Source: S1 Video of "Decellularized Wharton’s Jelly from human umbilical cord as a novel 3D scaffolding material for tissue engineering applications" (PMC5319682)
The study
The authors strip the cells from Wharton's jelly, the connective tissue around the umbilical cord vessels, characterise the remaining matrix, and test how mesenchymal stem cells (MSCs) behave when seeded on it.

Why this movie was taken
It is part of the tests of how human Wharton's jelly MSCs interact with DWJM in culture. A 30 µm thick piece of DWJM was labelled with a fluorescent anti-fibronectin antibody (Alexa Fluor 488); the cells were labelled with CellVue Burgundy dye before seeding. Widefield inverted microscope, 10X objective. Four panels: top left, bright field; top right, labelled cells; bottom left, labelled matrix; bottom right, merge, with matrix green, cells red, and cells overlying matrix yellow. One image about every 15 min; the printed clock runs from 0 to 17:34:50 (h:min:s). Scale bar 100 µm. The methods mention 24 h of culture after seeding, but it is not fully clear whether filming began after it.

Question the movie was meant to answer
What do the cells do on and around the matrix over time, in position, shape and number, and does the matrix itself change?

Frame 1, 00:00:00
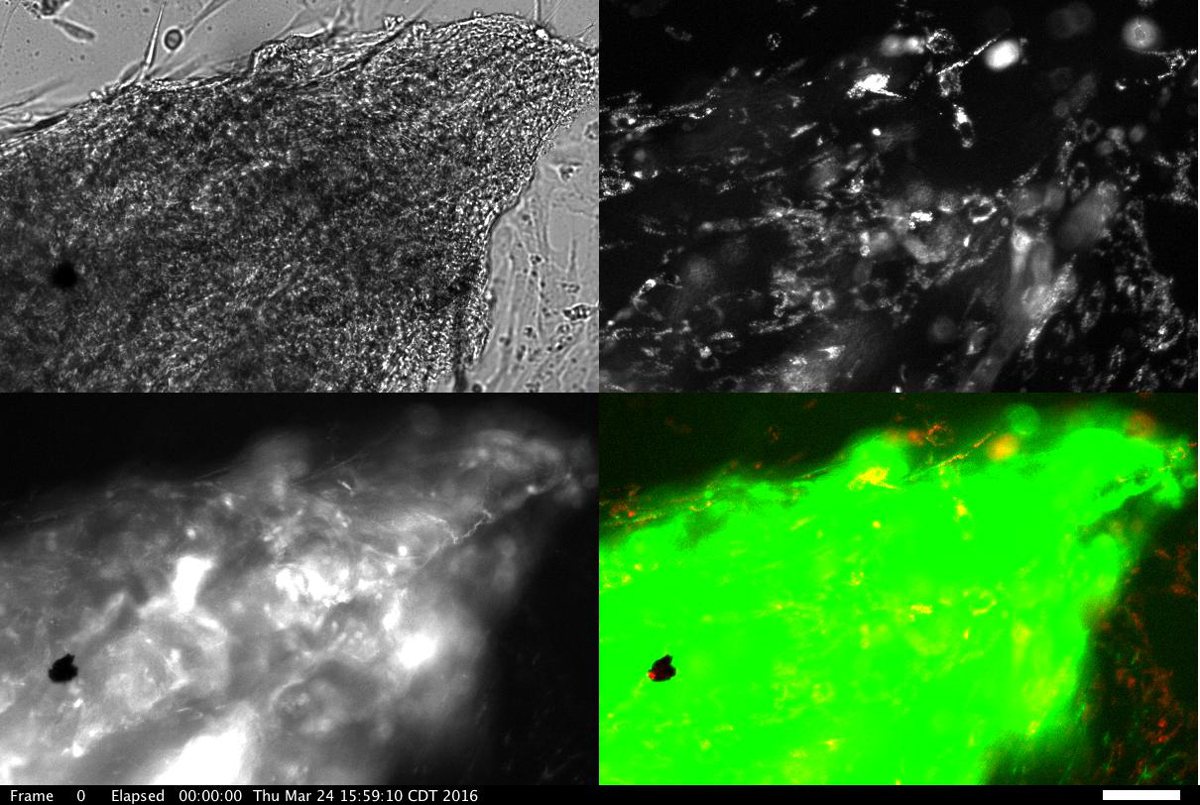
Mesenchymal stem cells are meeting a scaffold resembling the tissue they came from. Wharton's jelly is a collagen- and hyaluronan-rich connective tissue, and decellularization leaves mainly its extracellular matrix. Fibronectin, the labelled component, is a ligand that MSCs elsewhere are known to grip through integrins, linking it to the actin cytoskeleton for spreading and traction. The experiment asks whether cells settle on this matrix, migrate over or into it, multiply, or remodel it.

The cells are already attached. Beside the matrix, spindle-shaped cells lie spread on the dish, and along its upper margin thin cells and processes follow or project from the edge, so seeding probably happened at least hours earlier. A few rounded cells near that margin could be loosely attached, dividing or dying; one frame cannot say. CellVue sits in granules, often around a dark centre that is probably the nucleus, suggesting that much of this membrane dye has been taken into vesicles; it therefore marks cell bodies better than full outlines.

Labelled cells also overlie the matrix area, some sharp and others blurred, so they occupy several depths. Widefield overlap cannot separate cells on, within or beneath it. Fibronectin remains abundant but uneven, with dense patches and a fine strand near the free edge.

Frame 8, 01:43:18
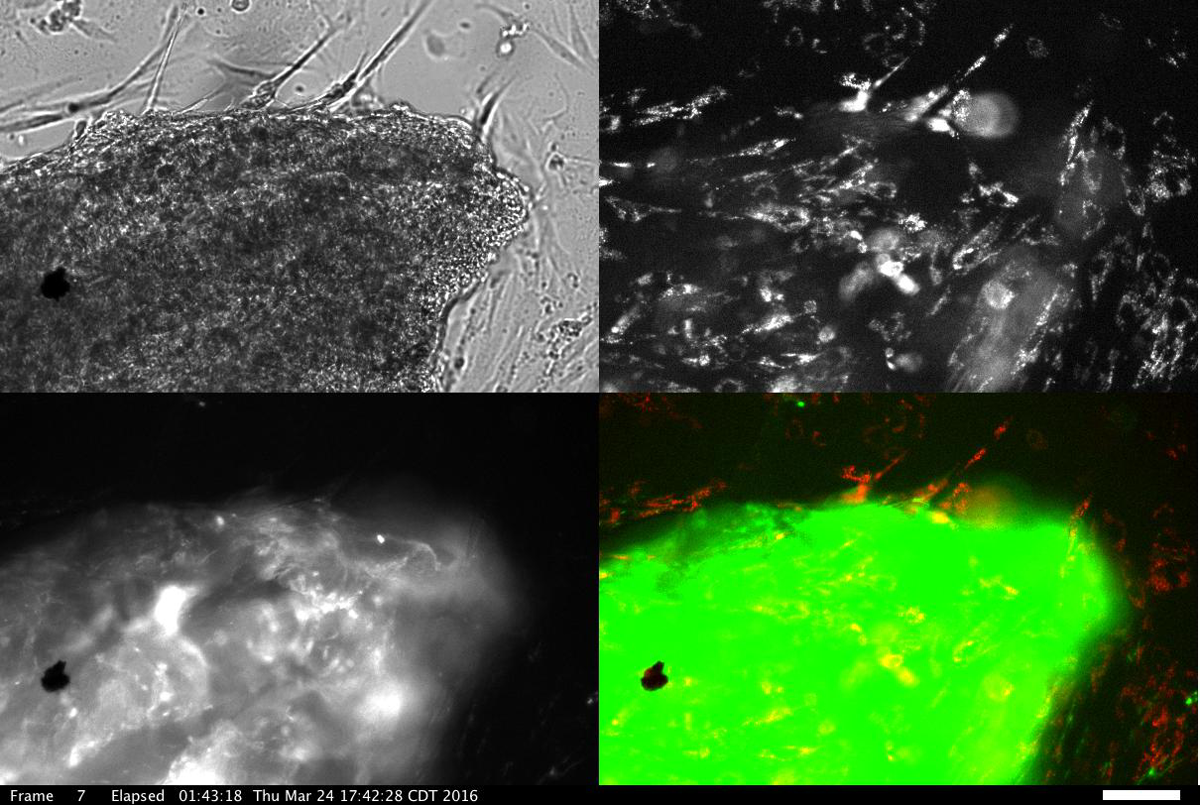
The matrix is being compacted or folded, most likely by the cells attached to it. Its upper far corner has drawn back by roughly 150–200 µm and become blunter, slowly for the first half hour and fastest between about 01:00 and 01:30. The margin farther along gives way by only about 25–80 µm, interior fibronectin patches move inward by about 25–70 µm, most on the far side, and the dark spot by about 15 µm; this gradient means the piece deformed rather than simply drifted. MSCs elsewhere pull on fibronectin through integrins and actomyosin, so traction by cells on the sheet is a plausible cause, though a partly unanchored edge could also curl or recoil passively.

As the margin recedes, several of its cells become straight spindles bridging matrix and dish, as expected if they are held at both ends and stretched, though active outward extension could contribute. Over the matrix, many cells now appear as elongated, roughly aligned streaks, and a few bright bodies have gathered in a cluster. Changing depth and focus limit any reading of shape, cell number or fibronectin loss.

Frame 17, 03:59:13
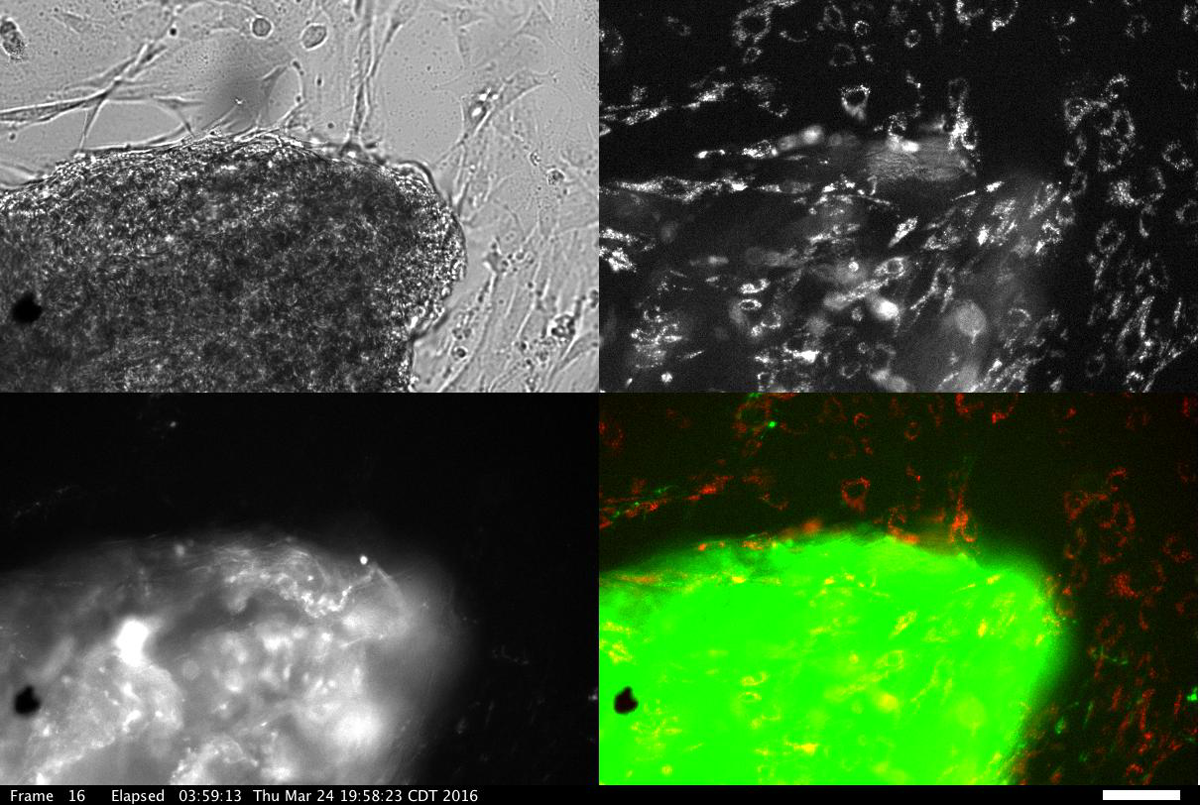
The matrix keeps compacting, and the whole visible piece now also slides away from its far corner, while cells along its margin reorganise their attachments. The dark spot and the interior fibronectin patches all travel roughly 35–60 µm the same way. Fine specks on the open dish near the far corner hardly shift, so this is probably matrix sliding over the dish rather than field drift. The far side draws in by about 80–90 µm and rounds off, some 40 µm more than the interior, while the upper margin retreats by about 40 µm, roughly with the interior. Traction by cells, including those outside the view, would fit, with passive curling possible.

The stretched spindles at the edge prove temporary. One shortens, leaves the margin and spreads on the dish as a broad cell with dye around a dark centre. Another reorients perpendicular to the edge, then broadens, and the corner spindle also widens. Loss of one adhesion, followed by recoil and respreading, is the probable sequence.

Faint fibronectin label lies along some bridging processes, perhaps matrix strands pulled out by cells, though stray antibody is possible. On the dish beyond the margin, two cells have rounded up by 03:59, as cells do on entering mitosis; no split is visible yet.

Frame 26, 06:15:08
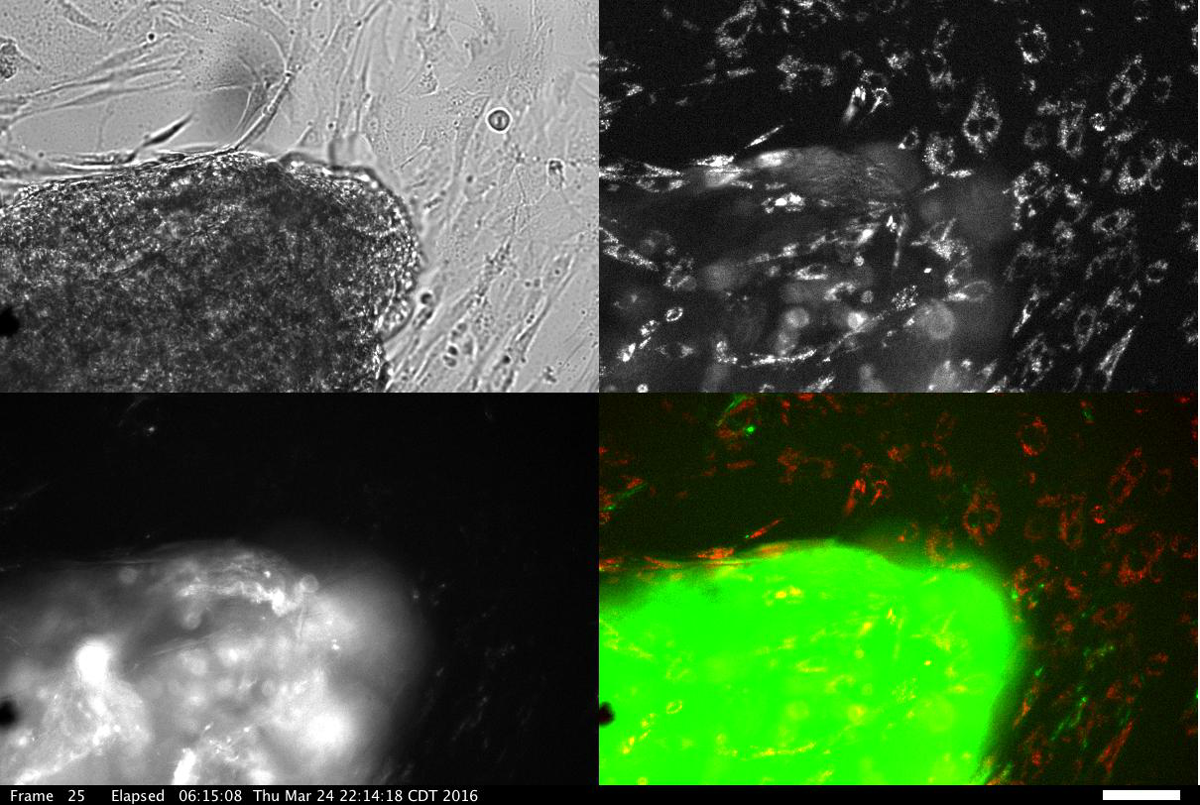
The cells are dividing on the dish while the matrix goes on sliding and shortening. Of the two cells rounded at 03:59, one has split by about 04:14 and the other is a touching pair at 04:29; both pairs have flattened by about 04:45. A third cell, beyond the far corner, is rounded by 05:30 and carries a sharp line across its middle from about 05:45 to 06:15, probably a metaphase plate. Newly divided MSCs therefore respread close to the retreating matrix within about half an hour.

Fine specks on the dish hold their positions, yet the far side of the matrix draws in by about 55–60 µm. Most interior fibronectin patches move inward by 40–60 µm but the dark spot by only about 30 µm, so the tissue shortens internally as well as sliding. Fibronectin near the upper edge crowds into a denser band, probably by folding or bunching.

The corner spindle lets go and spreads on the dish, repeating the release seen earlier. Farther along, cells gather into long spindles parallel to the margin, beside fine fibronectin strands running the same way; shared tension could align both. Over the matrix, a dye-bearing strand lengthens to roughly 250 µm, probably one stretched cell or several end to end. Near the upper margin, two narrow bodies come to lie side by side without prior rounding, so the second is more likely a neighbour than a daughter.

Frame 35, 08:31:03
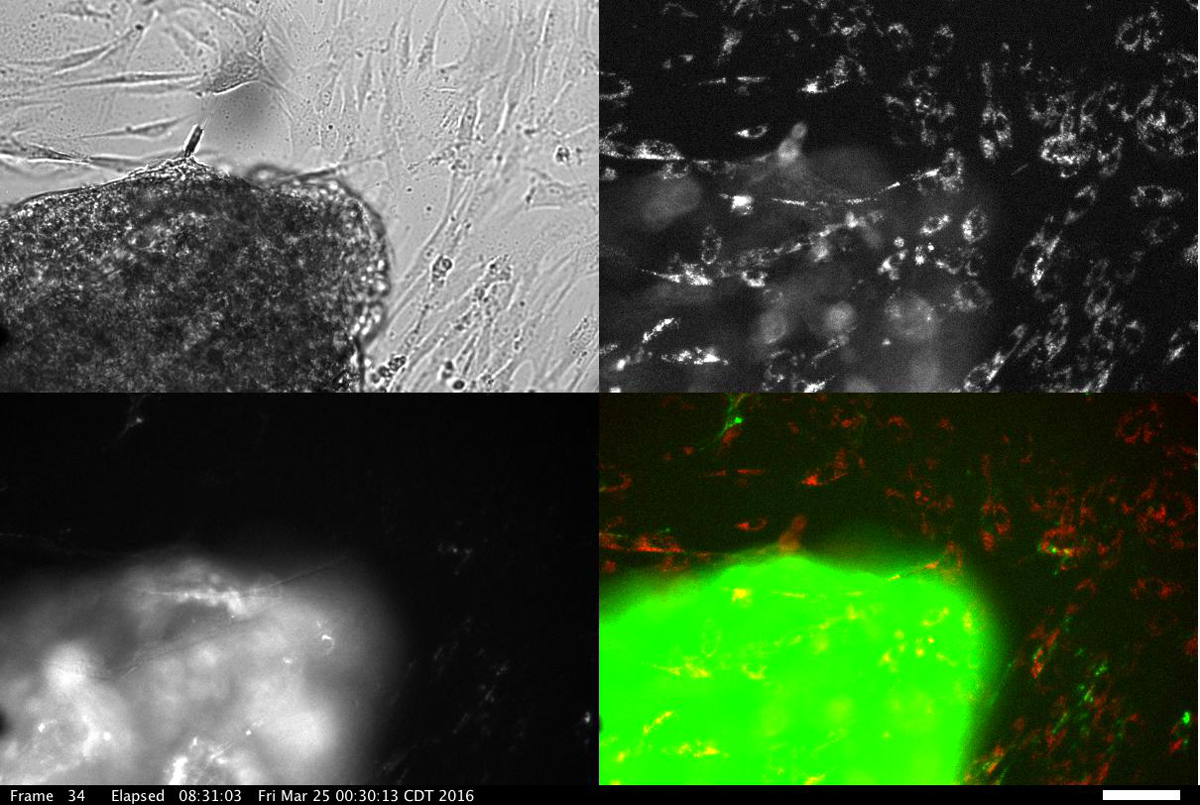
A mesenchymal stem cell leaves the dish and withdraws toward the matrix, reversing the usual outcome of the earlier releases. A straight tether runs between a small peak in the upper margin and a spread cell farther out. The tethered cell's dye-bearing body then moves down it and blurs, probably as it rises toward the matrix surface. Between about 08:00 and 08:31 the outer connection is lost and the cell shortens into a stub on the peak. Failure of the dish-side grip and actomyosin recoil would explain this, perhaps after active migration toward the matrix.

The margin beside the peak draws back, leaving spindles stretched from it, so the matrix resists and deforms under local anchorage. Near the far corner, another elongated cell spans the edge beside a fine, straight fibronectin strand, consistent with traction aligning or drawing out fibres. The far side retreats by about 35–40 µm, less than in the previous interval.

The dish cell that held a mid-line at 06:15 completes division: it is two bodies at 06:30, and they have flattened by about 07:00. Small rounded dye spots over the matrix could be cells or fragments; the opaque tissue hides whether cells divide there too.

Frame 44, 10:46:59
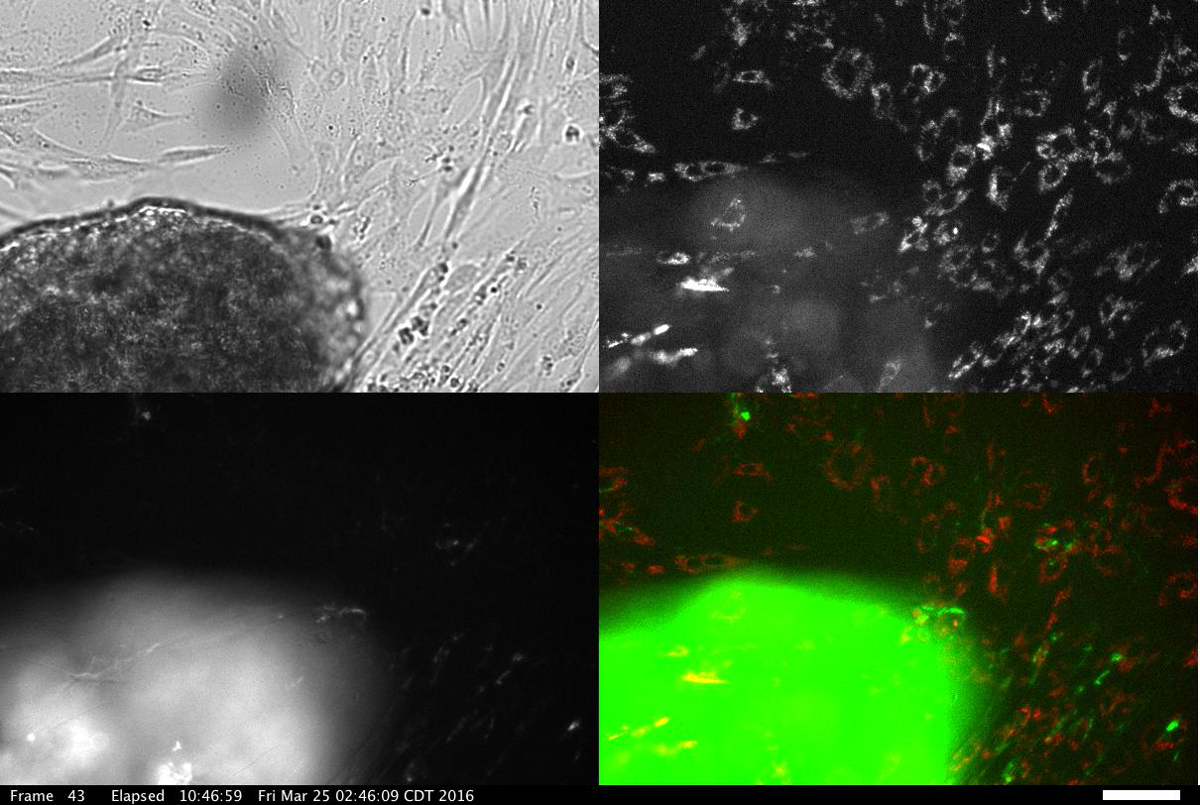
The matrix is rounding up into a smoother, thicker-looking mound. Its upper margin retreats by roughly 35–55 µm, more toward the far shoulder, and its far side by about 30–35 µm, while specks on the dish stay put. The stub on the peak is gone by about 09:00, probably drawn onto or into the edge. A smooth dark rim replaces the irregular margin, and the dense upper fibronectin band blurs away; the sheet has probably curled or lifted out of focus, so this is not evidence of fibronectin degradation.

Between about 09:45 and 10:30, the long dye-bearing strand over the matrix shortens toward one end, leaving compact, bright spindles. Contraction after losing an anchor is likely, though focus may hide the rest. At the far shoulder, the bridging cell shortens among clustered neighbours, and curved fibronectin strands remain beside them as the bulk recedes, suggesting that these cells hold matrix fibres in place. The sharp ringed cell just inside the upper edge may lie beneath the matrix, on the dish.

Proliferation on the dish continues in a burst. One cell rounds by 09:01 and is a pair at 09:31; another, just above the shoulder, is rounded with a mid-line at 09:46 and a pair at 10:02; a third, among the aligned spindles, rounds by 09:16 and probably splits by 09:46.

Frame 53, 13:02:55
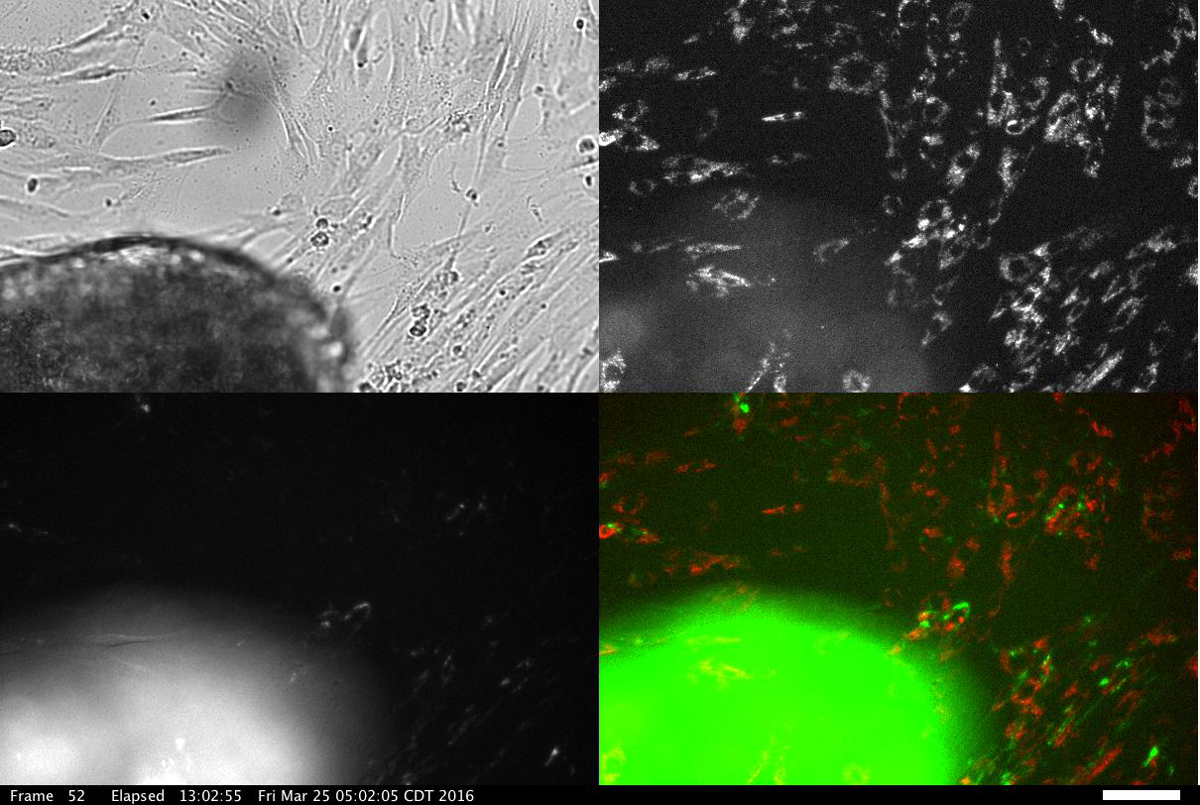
The contracting matrix is now sliding off the cells beneath it. Its upper margin retreats by roughly 50 µm, fairly steadily after about 11:00, while the field hardly drifts. The sharp ringed cell that lay just inside that edge stays in place and ends up outside it, strongly supporting the suggestion that it was attached to the dish under the matrix.

Other bright cells over the matrix blur into diffuse discs by about 12:00, probably carried upward as the piece curls and thickens, so their disappearance is not evidence of death.

At the far shoulder, the bulk continues to pull back, but the curved fibronectin strands and their cells stay put, now joined to the edge by elongated cells. Dish-anchored cells are probably retaining pulled-out fibres.

Away from the matrix, another cell divides: it is rounded by 12:17, is two bodies by 12:47, and both are flattening by 13:02.

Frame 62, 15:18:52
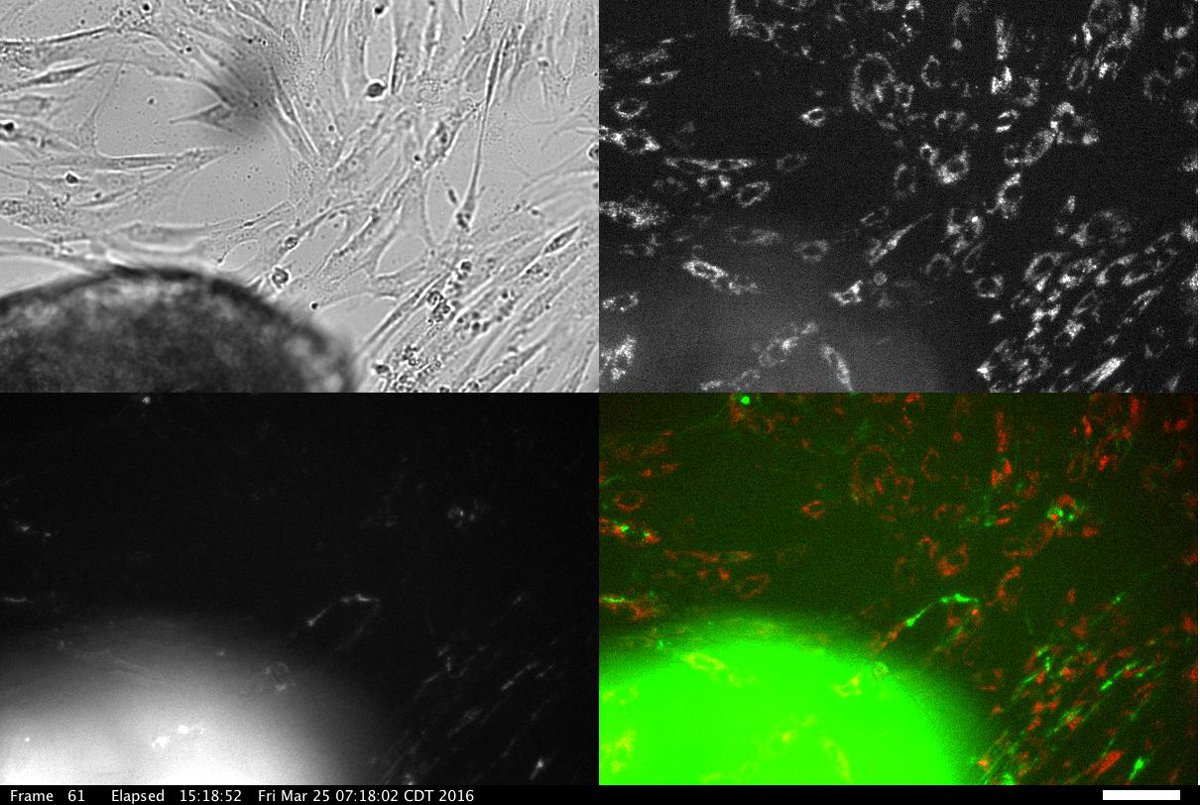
The cells are now drawing matrix fibronectin out along their own axes. At the far shoulder, the curved strand straightens between about 14:00 and 15:00 into a taut line of roughly 90 µm, as one cell of its cluster moves toward and inside the matrix outline. Cell traction at the strand's ends is the likely cause. Farther out, scattered fibronectin specks become parallel streaks along the aligned spindles. These are probably pulled or transferred fibres, since the antibody labelled the matrix, though leftover antibody on new fibronectin is possible.

The upper margin retreats steadily by about 40 µm while the far side barely moves. Several cells within the outline remain sharp, and two elongate and reorient, so they are probably crawling on the dish beneath it.

On the dish, a cell is rounded at 13:48, is two compact bodies at 14:03 and has flattened by 14:33: another division, following the same rapid round, split and respread course as the earlier ones.

